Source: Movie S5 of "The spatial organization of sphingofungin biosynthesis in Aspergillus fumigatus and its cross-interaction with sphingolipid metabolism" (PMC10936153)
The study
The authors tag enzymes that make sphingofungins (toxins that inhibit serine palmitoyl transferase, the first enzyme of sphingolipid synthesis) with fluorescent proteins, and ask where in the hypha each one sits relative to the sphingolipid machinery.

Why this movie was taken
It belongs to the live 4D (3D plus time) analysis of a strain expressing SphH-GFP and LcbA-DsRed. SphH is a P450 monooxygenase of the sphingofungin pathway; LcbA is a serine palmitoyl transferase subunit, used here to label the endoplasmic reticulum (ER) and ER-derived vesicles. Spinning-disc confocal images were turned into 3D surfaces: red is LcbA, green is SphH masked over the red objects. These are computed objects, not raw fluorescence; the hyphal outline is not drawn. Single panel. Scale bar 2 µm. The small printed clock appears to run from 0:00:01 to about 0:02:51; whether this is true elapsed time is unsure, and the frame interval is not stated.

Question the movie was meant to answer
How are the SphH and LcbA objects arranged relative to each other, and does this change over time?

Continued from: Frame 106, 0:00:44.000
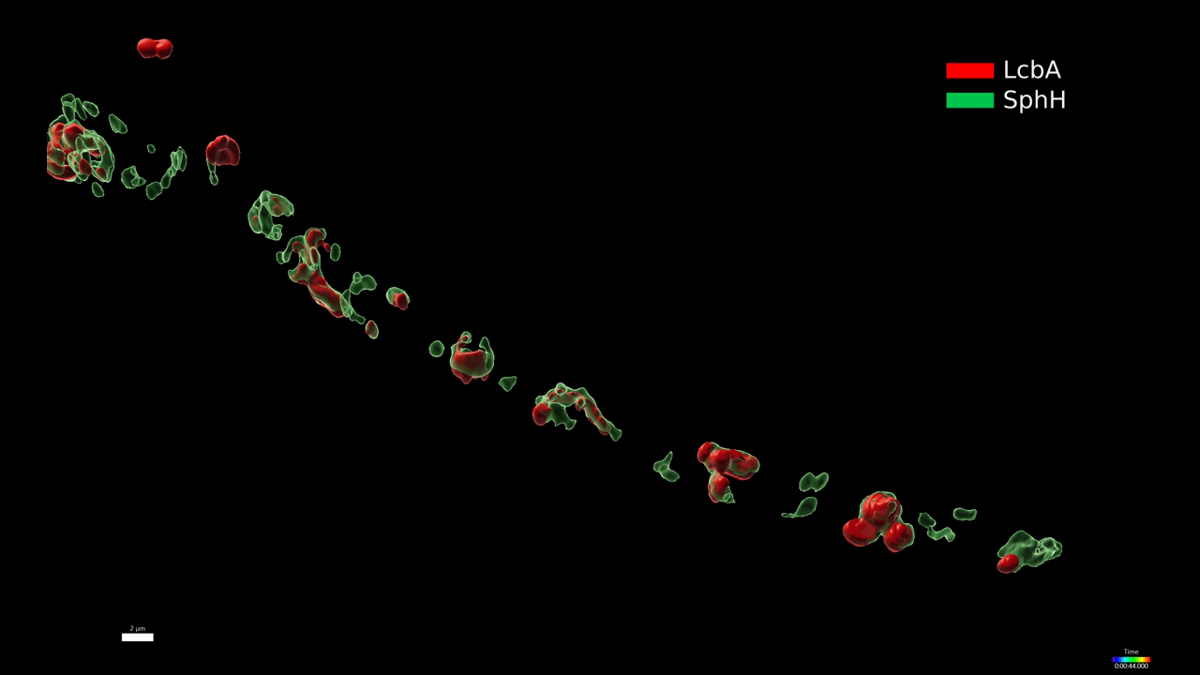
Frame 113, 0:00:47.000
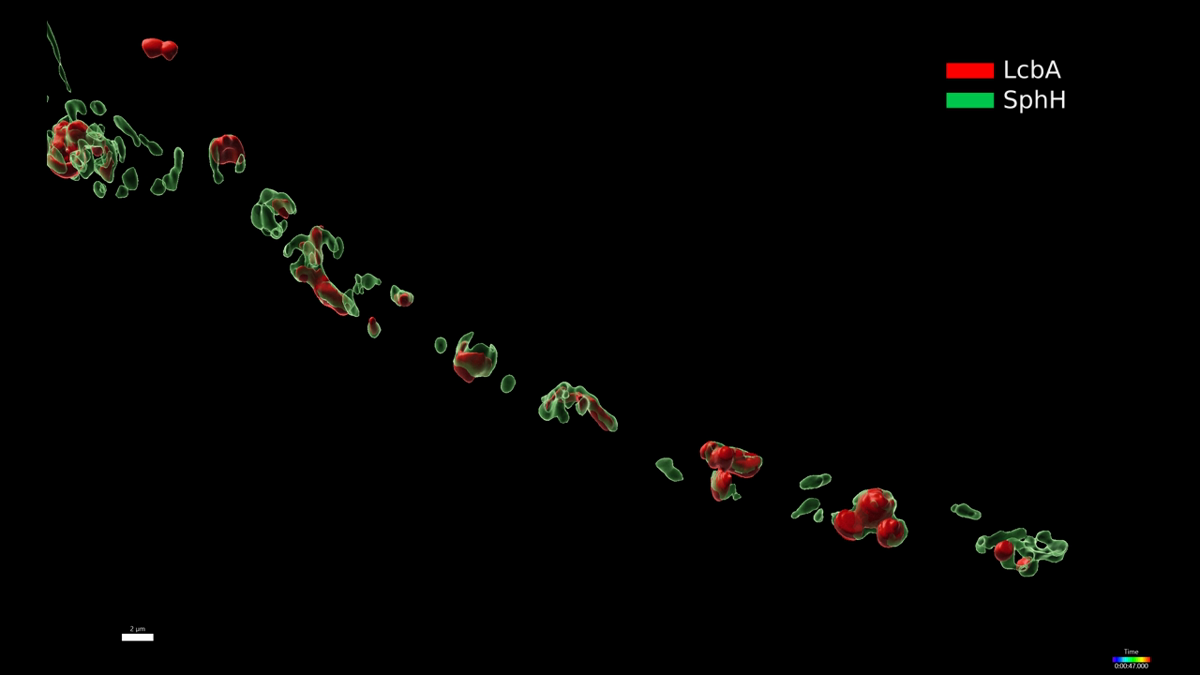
The terminal ER-like cluster opens from a sheet into a looped network, reversing the broadening in my last note within three views. Its SphH sheet first acquires one gap, then several, while its span grows from about 4 to nearly 6 µm. This looks like sheet-to-tubule conversion, which in other cells involves curvature-generating proteins such as reticulons, though SphH thinning below threshold or the sheet turning would also open gaps.

LcbA stays focal within this network. A second compact LcbA body appears at the outer edge, then approaches the first, narrowing their separation from about 3 to 1.5 µm. The stepwise approach suggests movement along or with the membrane, but its origin is unclear.

One lobe of the triple body again reads as SphH alone for one view, then LcbA returns in the same outline, supporting hidden overlap there. The arch cluster's LcbA lobe and the opposite-end SphH strand also switch state, fitting signal near threshold.

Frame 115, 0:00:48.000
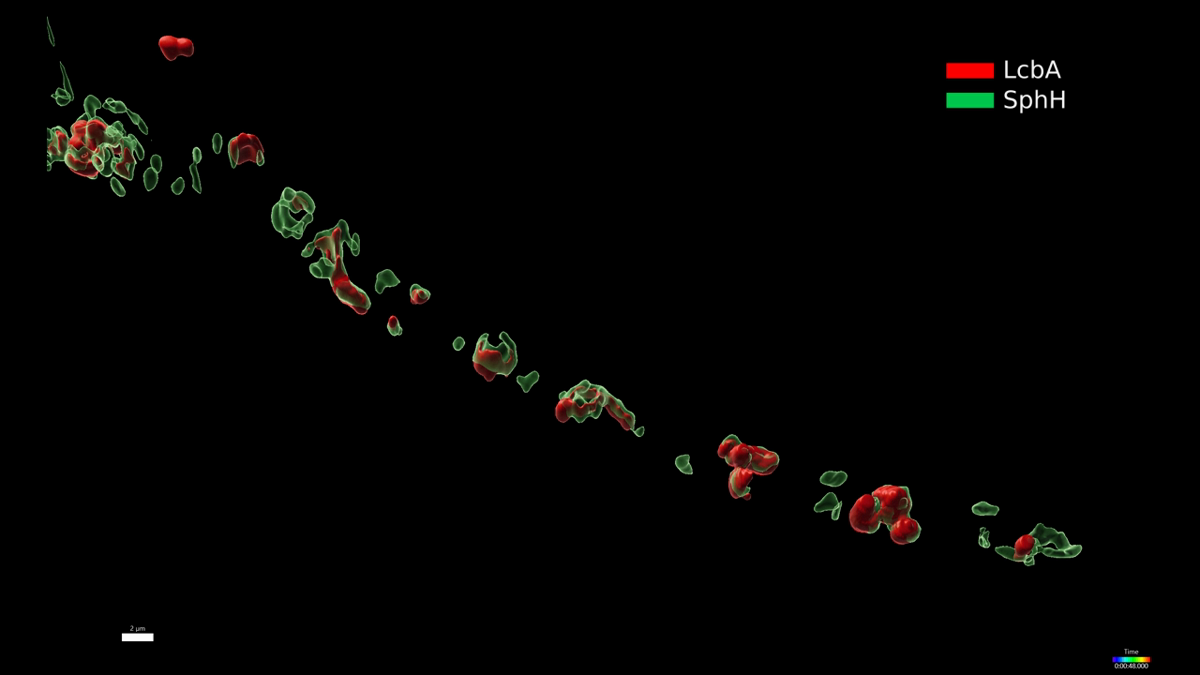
The whole set of endomembranes shifts together by about 1.2 µm along the hypha, toward the terminal cluster. The large clusters, the small SphH pieces and the off-axis LcbA doublet all move by nearly the same amount, and more membrane appears at the cropped opposite end. Motors pulling separate organelles would rarely match so closely, so this is probably the hypha or stage moving, not transport.

With that shared shift set aside, the main local change is in the terminal cluster. Most of its loops give way to a simpler bent SphH band with a detached fragment, which weakens the sheet-to-tubule conversion I proposed: thin SphH near threshold could make such gaps come and go. Only one compact LcbA body remains there. The second had been approaching it, so merging is possible, but loss below threshold is equally plausible.

The arch cluster's LcbA lobe returns, again fitting flicker. Elsewhere partial overlap persists: the hollow cluster keeps its SphH cup around an LcbA core.

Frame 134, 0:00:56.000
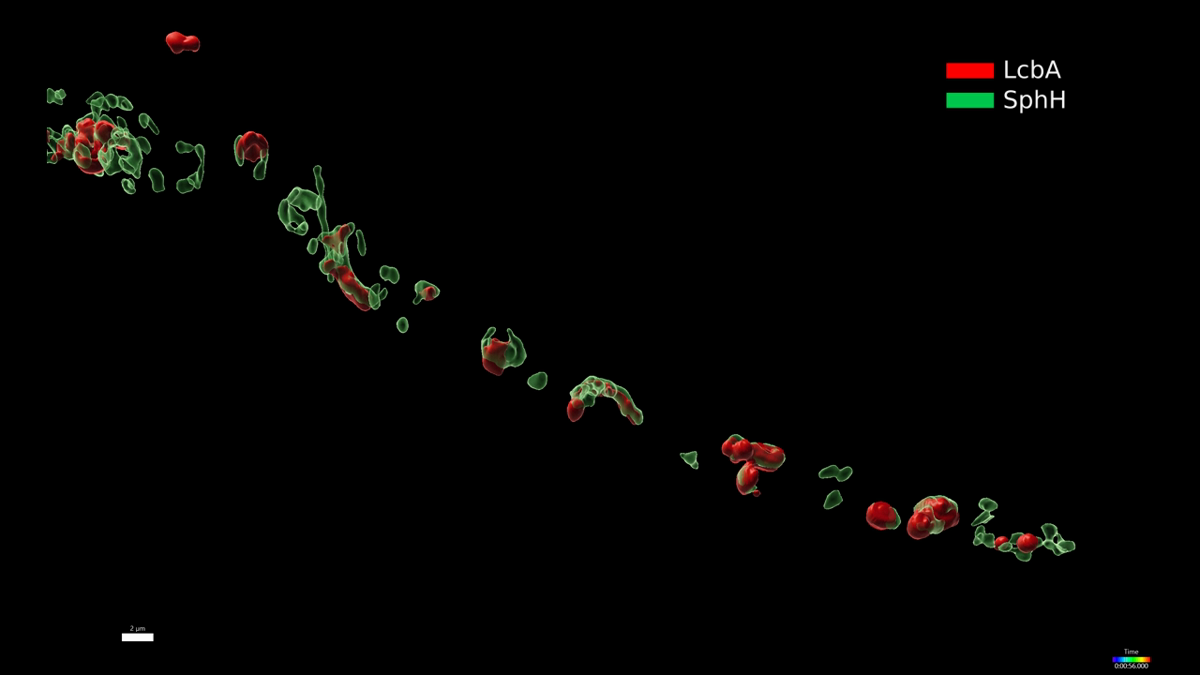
The triple LcbA body now spreads and divides, in two phases. For most of the interval its lobes flatten from a tight triangle into a shallow arch but stay joined. In the last two views, the middle lobe moves about 2 µm away from the lobe nearest the compact neighbour and packs against the outer lobe. One LcbA body is left alone, beside a pair edged by SphH. The compact neighbour barely changes, so local pulling along the cytoskeleton followed by membrane fission is plausible, though a thin tether could lie below threshold.

In the terminal cluster, LcbA first extends from its compact body toward the triple body, then resolves into a second, smaller LcbA body, while the SphH band breaks into patches. Budding or flicker could explain this.

Nearer the opposite end, an SphH strand appears whole between two views beside the elongated LcbA cluster, with about 4 µm showing above it, and persists almost free of LcbA. It is as straight as the earlier long process and begins as abruptly, so it is more likely another fixed imaging artefact than an SphH-rich extension of the ER.

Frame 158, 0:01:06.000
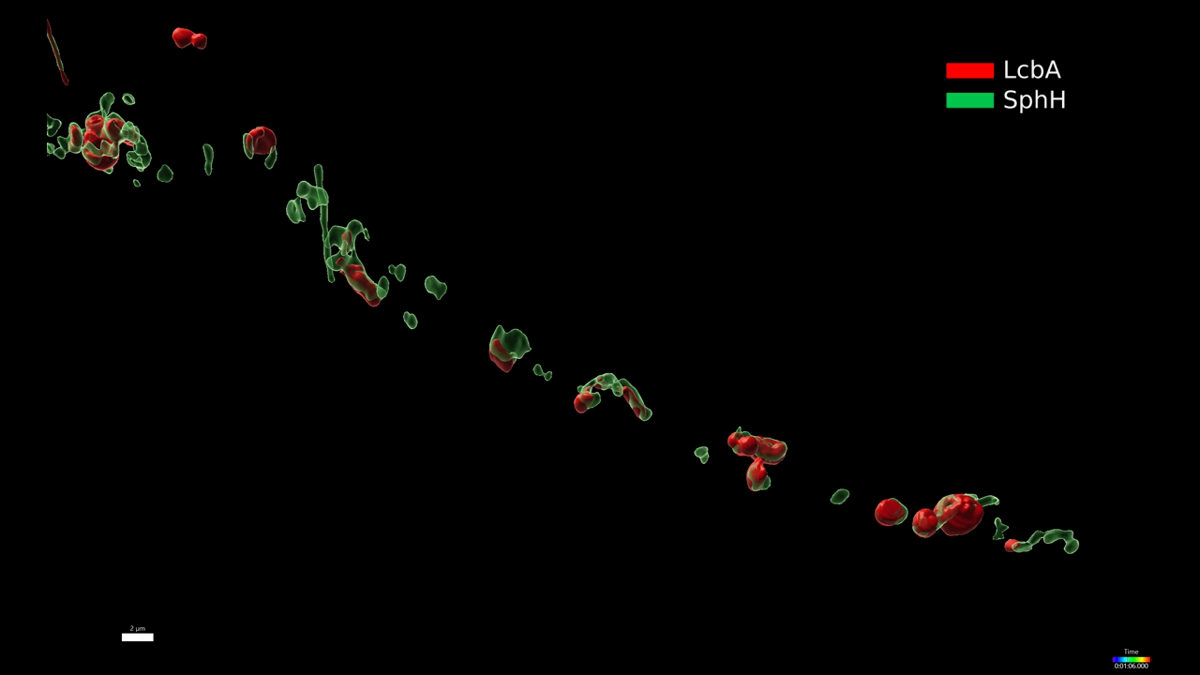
The divided triple LcbA body rejoins, then separates again. Within three views the lone lobe is linked to the middle lobe as a three-part chain; the link holds for four views and is then lost for the last four. The fission I proposed was therefore incomplete or quickly reversed: a thin, stretchable membrane neck near threshold explains both steps more simply than repeated fusion and fission. Meanwhile the outer lobe broadens into a rounded body about 3 µm across, with SphH mainly along its edges. Membrane or LcbA may be gathering there, though a flattened ER domain turning face-on would look similar. The compact neighbour again barely changes.

Elsewhere visible LcbA recedes while SphH stays. The terminal cluster's larger LcbA body disappears in the last two views, leaving a small one beside a newly continuous SphH band, and the elongated cluster loses LcbA from its upper part. Dimming near threshold is likely, but the enlarging outer lobe argues against uniform bleaching. The opposite-end strand again switches between proteins on an unchanged line, fitting flicker or an artefact in both channels.

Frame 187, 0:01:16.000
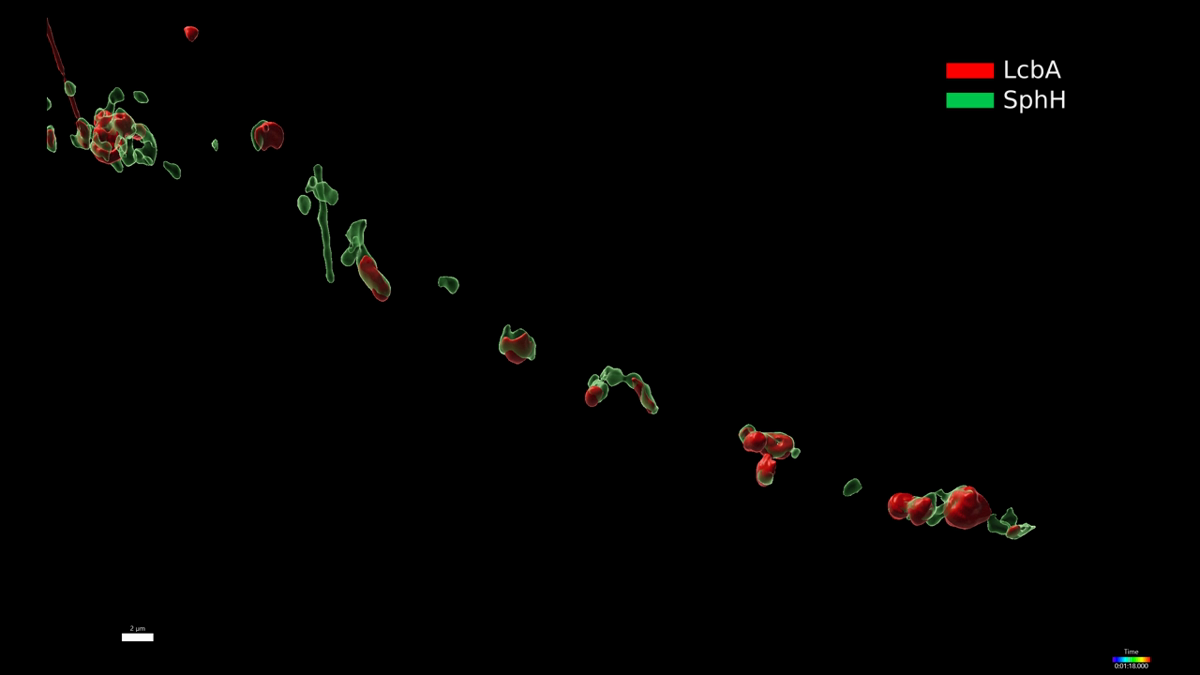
The triple body's lobes change partners. The lone LcbA lobe rejoins the middle lobe in the first view and stays with it in nearly every view after, while an SphH-lined seam about half a micrometre wide separates this pair from the rounded outer lobe. The seam opens and narrows more than once: the bodies nearly touch midway, and the outer lobe stands off again in the last two views with SphH bridging the gap. This supports a membrane neck that contains SphH but too little LcbA to be segmented; flexing of connected ER would then explain the changing partners without repeated fission and fusion.

Beyond the outer lobe, the terminal SphH band breaks up, loses its far end and ends as a sheet touching that lobe, holding a small LcbA core. Retraction or loss below threshold could explain this.

The strand beside the elongated cluster, now seen as nearly 8 µm long, stays fixed while neighbours drift about 0.7 µm. Like the earlier long process, it is probably an imaging artefact. The SphH cup nearer mid-hypha shows LcbA across more of its base, although total visible LcbA falls by about a tenth and SphH by about a quarter, so dimming is uneven rather than absent.

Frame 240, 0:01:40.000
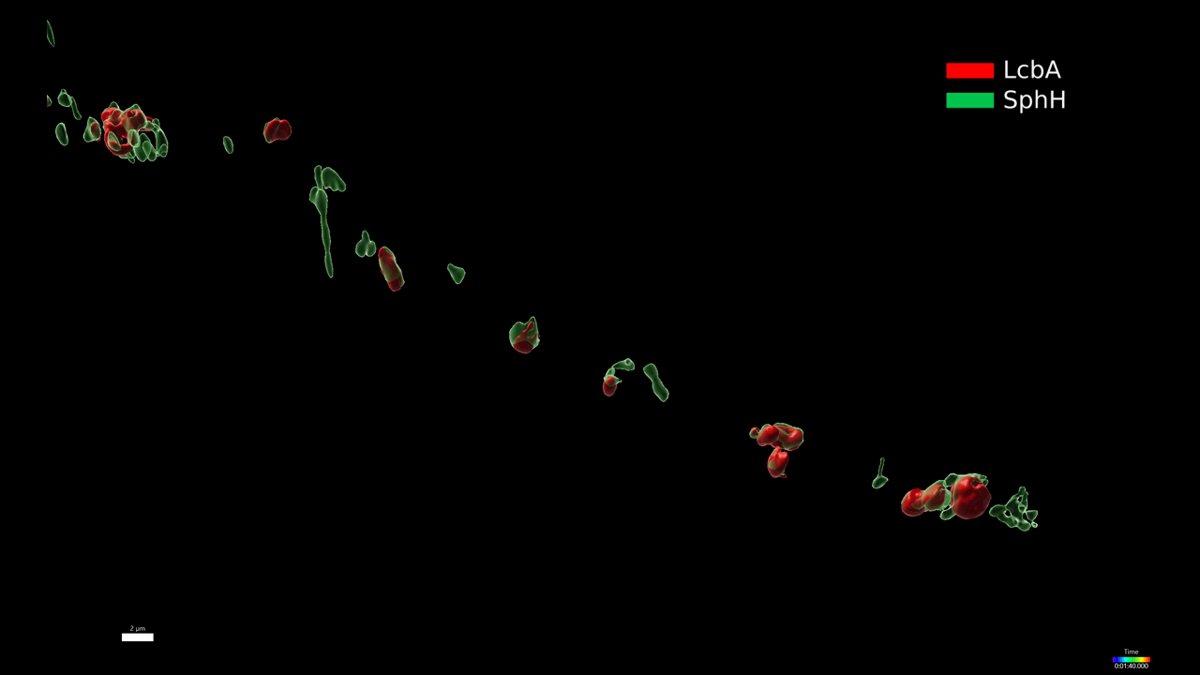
The triple body holds together for most of this interval and then begins to part again. Its middle LcbA lobe stays pressed against the rounded outer lobe, merging with it in only a few views, and in the last three views a gap of up to about 0.6 µm opens between them. SphH bridges that gap, again fitting a stretchable neck, and it also spreads into a lasting cap over the outer lobe, perhaps ER extending around it. The lone lobe reads as SphH alone for two views before LcbA returns, again suggesting overlap hidden beneath the LcbA surface.

Beyond this body, the terminal SphH sheet loses its small LcbA core by mid-interval and ends as an open, looped network without visible LcbA. Separation of SphH-rich membrane is possible, but its outline changes so abruptly that signal near threshold is equally plausible. The arch cluster's far lobe also ends as SphH alone.

Visible LcbA falls by about a quarter overall, yet the compact neighbour keeps its shape. Most clusters drift roughly 0.5–1 µm, whereas the long SphH strand does not move, which favours an artefact over anchored membrane.

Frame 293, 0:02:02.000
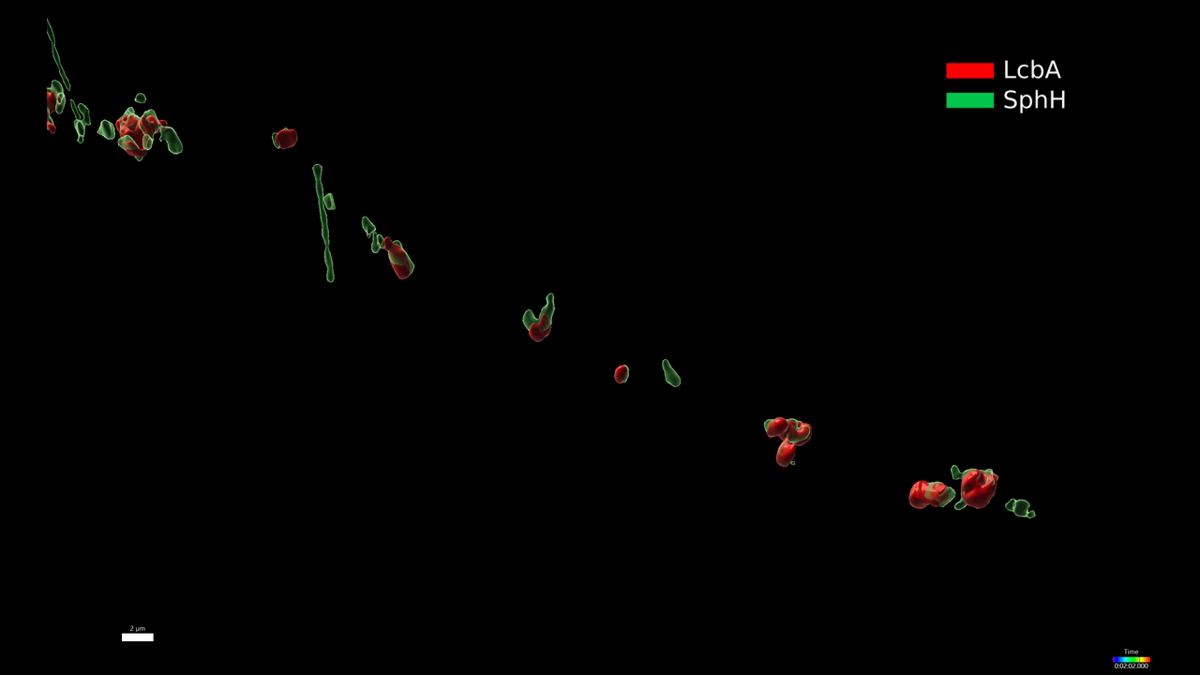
The triple body now stays visibly divided. The lone and middle LcbA lobes, by now one elongated body, part from the rounded outer lobe, and the gap widens from about 0.5 to nearly 2 µm by mid-interval before closing again to less than 1 µm. SphH first spans the gap as a thin strand, is then reduced to a piece above it and briefly vanishes; later the bodies draw close with SphH between them. A stretchable SphH-containing neck that thins below threshold fits this, although true fission is possible.

The outer lobe also opens a hole in its LcbA surface, closes it, and ends creased. It is therefore probably a shell, perhaps ER around a nucleus: in raw images of the same tagged pair, both proteins form nucleus-sized perinuclear rings. No marker here identifies what it encloses.

The terminal SphH network shrinks to small pieces without LcbA, and SphH surfaces across the hypha lose about a third of their area while LcbA changes little. The long SphH strand breaks into pieces, then reappears whole on the same line while neighbours drift roughly 0.7–1.5 µm, as a fixed artefact near threshold would. The compact neighbour keeps its arrangement.

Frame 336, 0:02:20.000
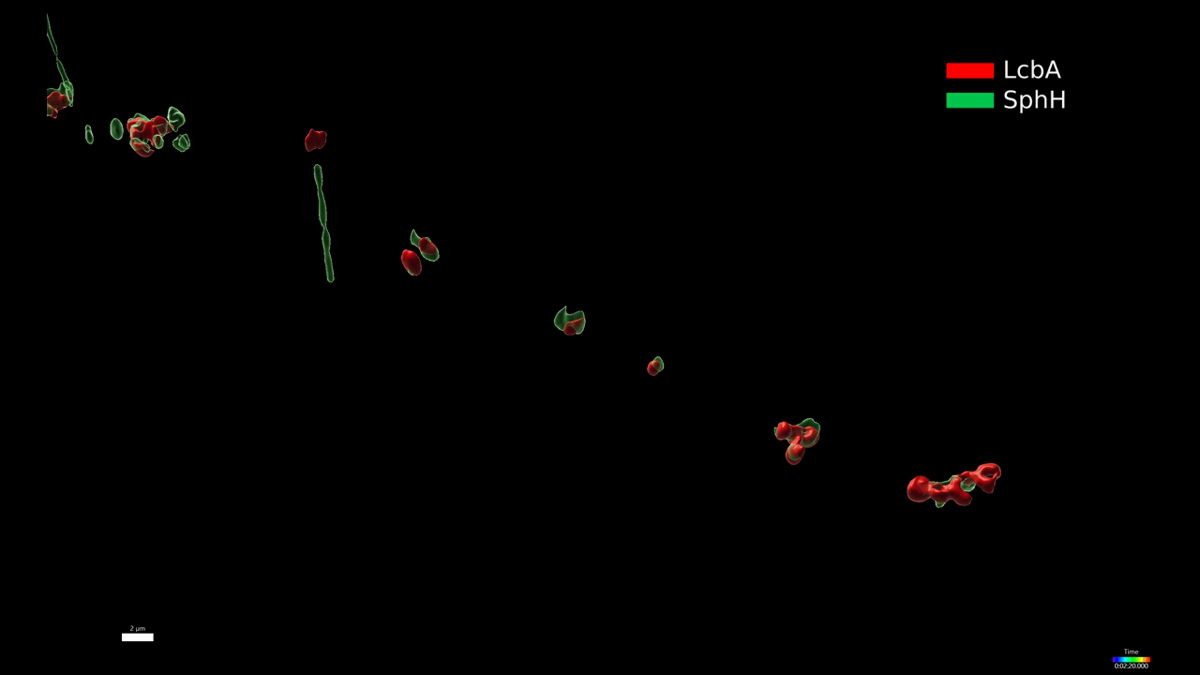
The triple body's rounded outer lobe changes shape and, in the last view, lies in line with its neighbours as one LcbA chain about 6 µm long. Its shell creases early and extends an arm away from the lone lobe, a shape it keeps for most of the interval. Apart from one brief contact it remains separate from the middle lobe until the end, with SphH between or above them; in the final view SphH is reduced to small patches. A folded ER sheet or a perinuclear shell seen from a changing angle could both look like this. The terminal SphH pieces briefly enlarge, then dwindle and vanish.

The last view needs care. Mid-hypha clusters and the outer lobe jump together by about 1.2–1.3 µm toward the terminal end, while the compact neighbour, the lone lobe and the opposite end barely move. The elongated cluster also splits into two LcbA bodies. Movement of the hypha or stage while a stack was being collected would shift only some depths, so the final stretching and splitting may be distortion, not unfolding or fission.

The long SphH strand vanishes whole twice and returns unmoved as neighbours pass, as an imaging artefact would.

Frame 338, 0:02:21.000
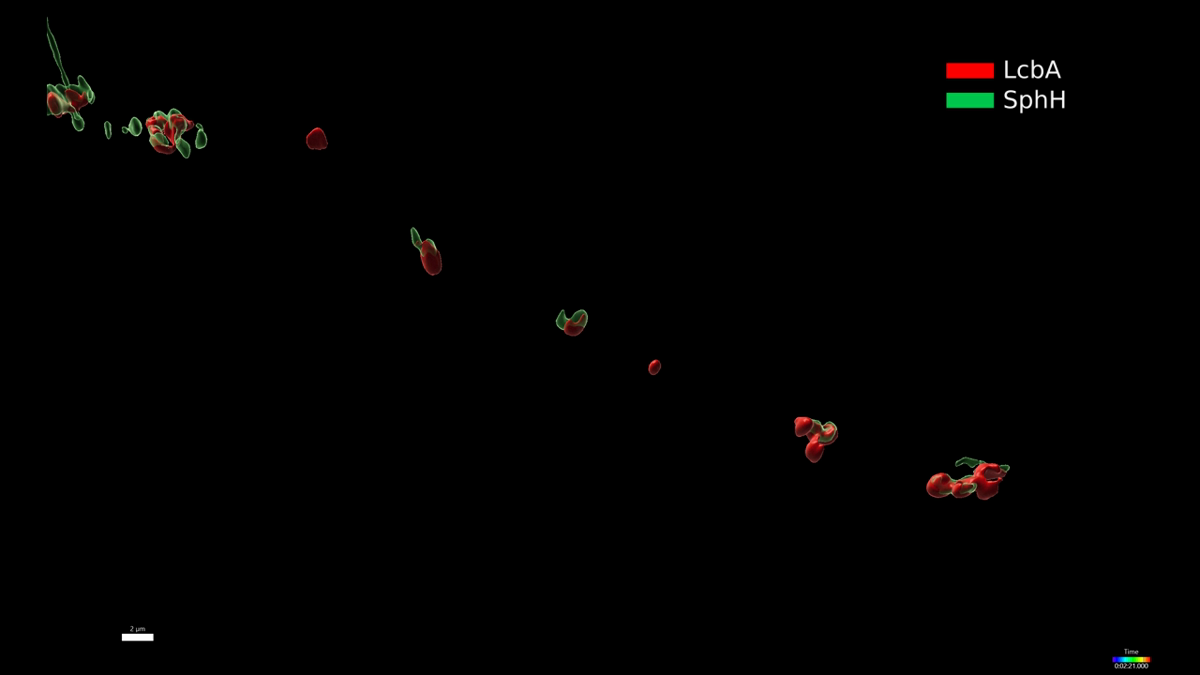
The hypha's two ends now make the shift that its middle made just before. The compact neighbour, the lone lobe and the opposite-end clusters each move about 1.1–1.2 µm toward the terminal end, while mid-hypha bodies barely move. If the stage or hypha moved while a z-stack was being collected, planes at different depths would register the same shift one time point apart.

The elongated cluster supports this: its two LcbA bodies realign into one, so their separation was probably shear in the stack rather than fission. The triple body likewise shortens from 6 to about 5 µm as its lone lobe catches up with a nearly stationary outer lobe, so its stretched chain was at least partly shear too. Its LcbA stays joined.

The small mid-hypha LcbA body loses its SphH cap, but that cap had lasted one view only and sat where a separate SphH patch, about 2.6 µm away, had been. The shear probably carried the LcbA body up to it, so this brief overlap was not a real association. An SphH strip about 2 µm long lies above the triple body again. The long SphH strand vanishes whole once more, as an imaging artefact would.

